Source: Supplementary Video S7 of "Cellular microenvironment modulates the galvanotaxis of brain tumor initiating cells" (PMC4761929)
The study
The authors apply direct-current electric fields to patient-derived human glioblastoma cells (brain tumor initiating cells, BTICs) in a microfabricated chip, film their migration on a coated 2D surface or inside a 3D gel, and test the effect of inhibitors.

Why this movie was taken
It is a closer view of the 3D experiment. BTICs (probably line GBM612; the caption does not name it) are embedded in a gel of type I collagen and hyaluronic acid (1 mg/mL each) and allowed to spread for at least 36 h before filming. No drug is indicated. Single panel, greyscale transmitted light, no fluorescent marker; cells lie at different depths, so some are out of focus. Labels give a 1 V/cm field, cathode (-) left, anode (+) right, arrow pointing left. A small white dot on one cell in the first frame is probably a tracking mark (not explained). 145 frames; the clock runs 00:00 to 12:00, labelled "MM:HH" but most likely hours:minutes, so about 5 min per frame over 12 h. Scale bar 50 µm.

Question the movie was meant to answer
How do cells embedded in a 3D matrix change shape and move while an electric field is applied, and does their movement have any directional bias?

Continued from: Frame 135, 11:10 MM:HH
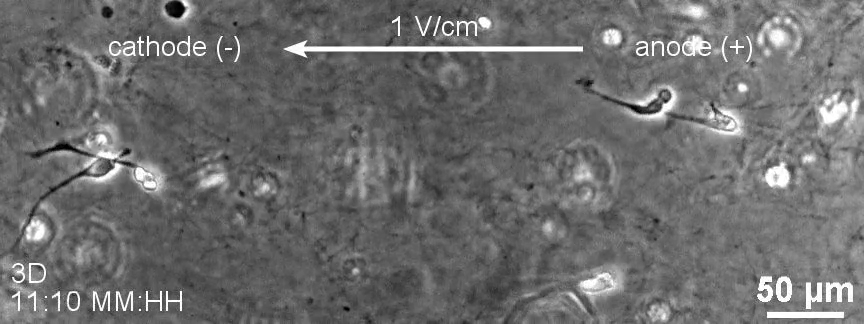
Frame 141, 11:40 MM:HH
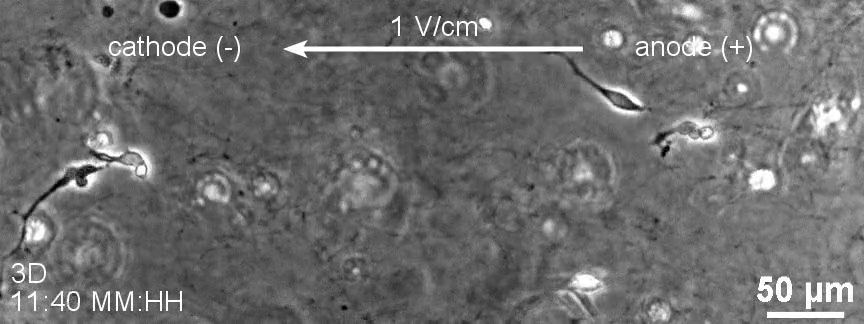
The former leader loses its front once more. Its process beyond the crossing collapses by about 40 µm, roughly two-thirds of it by 11:20, yet the stub stays continuous with its body while the marked cell moves clear, which supports that process being the leader's. The leader's front lobe slides into the stub, but its rear gains only about 5 µm. The marked cell's body enters its curved process by 11:30 and advances roughly 12 µm, trailing lobes, so it had not relied on its neighbour for traction.

Near the anode, the cell that entered as a spindle still leads its pair. Its rear knob empties forward, reappears at 11:25 and merges by 11:30. It becomes a spindle again, more than 20 µm ahead, and only then does its tip extend quickly. Behind it, the former round cell withdraws its new branch, but its cathodal process bends across the field and splits into two dense stubs as its body is hauled nearly 20 µm. The two cells part, which weakens the shared-path idea; a blocked pore or slipping adhesion is plausible.

The partner compacts without dividing; the blurred neighbour's anodal movement pauses.

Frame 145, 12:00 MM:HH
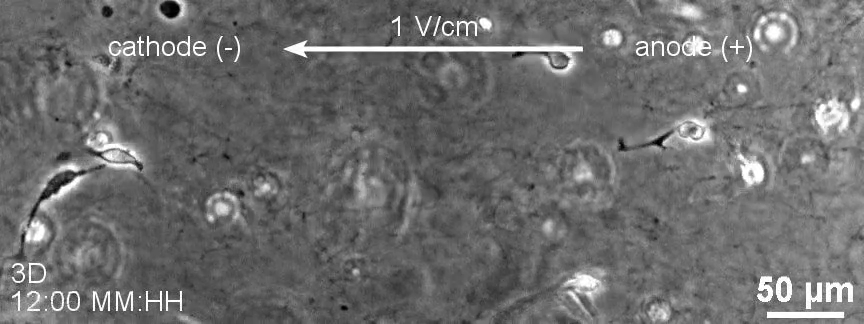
The leading cell of the near-anode pair, which entered as a spindle, ends the movie with one of its fastest runs: it drops its pointed tail by 11:50 and glides nearly 50 µm as a teardrop, about 40 µm of it cathodeward, without pinching. This suggests firm front anchorage and a path wide enough for the nucleus. Its process also turns into line with the field, though the label hides part of it.

Behind it, the former round cell resolves its split front. One stub grows over 20 µm cathodeward, mostly by 11:50, and ends in a crosswise foot; the other shrinks into the branch point. The body compacts but gains little, so the earlier block was temporary and a new pull may be starting.

The marked cell absorbs its lobes and advances about 12 µm; the former leader draws its rear lobe into a spindle. Its stub does not clearly lengthen, although a dark body comes into focus just beyond it and may be a regrowing tip. A blurred neighbour moves across the field and slightly anodeward.

Over 12 hours, process-led cells show a clear but not absolute cathodal bias; without a field-off control, this movie alone cannot prove its cause.

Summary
These glioblastoma cells move through the collagen-hyaluronic acid gel by extending a thin process, probably anchoring its tip, and drawing the body into it before releasing the rear. Myosin contraction and nuclear squeezing probably drive the pinched, two-lobed bodies, but neither was labelled. At 00:00 shapes and orientations were mixed. By 01:30 the pair near the anode had separated; its leading cell then moved in steps, covering about 400 µm cathodeward by 12:00. Its former partner turned its process cathodeward before its body followed (03:30), but progressed more slowly. The marked cell partly lost its anodal process at 02:55, regrew it on a new course by 03:30, and travelled only after it collapsed for good between 05:10 and 05:45, then moved roughly 200 µm. Fronts often failed: the leader's shortened at 07:30–07:55, regrew around another process by 08:45, and collapsed again at 10:15 and 11:40. Later cells near the anode repeated the cycle, one gliding nearly 50 µm in the last 20 minutes. Many rounded cells hardly moved.

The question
The movie answers the shape question clearly and the direction question partly. Cells change from rounded, branched or bipolar forms to a single-fronted shape with a long process, then alternate between spindle, two-lobed and rounded bodies as they advance (03:50, 07:05, 09:55). Process-led cells mostly travel cathodeward, as comparing 00:00 with 12:00 shows, while stationary rounded neighbours shift only a few micrometres, which excludes gel drift as the explanation. The bias is not absolute. A knobbly cell moved anodeward from about 05:20 and can probably be followed for roughly 180 µm until 10:15; a blurred cell moved about 120 µm anodeward between 08:00 and 12:00; others crossed the field. The paper's wider 3D movie, labelled GBM612, also shows net cathodal movement, whereas its 2D movie of that line shows net anodal movement, as in four of five glioblastoma lines on collagen-coated glass (PMC9027426). The surroundings therefore seem to influence the preferred pole. Few cells are visible here, depth is unresolved, and there is no field-off or reversed-field comparison, so causation is unproven.

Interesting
1. The marked cell grew a long cathodal process hours before travelling, and moved substantially only after losing its anodal one. Its earlier, partial loss at 02:55 was followed by regrowth and no travel. Complete rear release, rather than front growth, may limit travel; but the partner did not speed up when it lost its side branch at 09:00. Confidence is low to moderate, from one cell. Laser-cutting the anodal process, or imaging adhesions with traction, would test this.

2. The former leader's body kept advancing while its distal front shortened (10:15). Adhesions along the process shaft may carry traction, perhaps near the crossing, where a shared fibre is possible. The decoupling is clear, but its cause is uncertain. Fibre-reflection imaging with labelled integrin, CD44 and myosin would locate the load.

3. The longest anodal movements came from two knobbly or blurred cells, whereas process-led cells mostly went cathodeward. Migration mode may set the response to the field, but another mostly rounded, out-of-focus cell near the cathode went about 110 µm cathodeward between 01:30 and 09:45, and hidden processes or a mixed population could explain the difference. Confidence is low. Three-dimensional tracking with field reversal, and shifting cells between modes by altering contractility or pore size, would help separate these explanations.

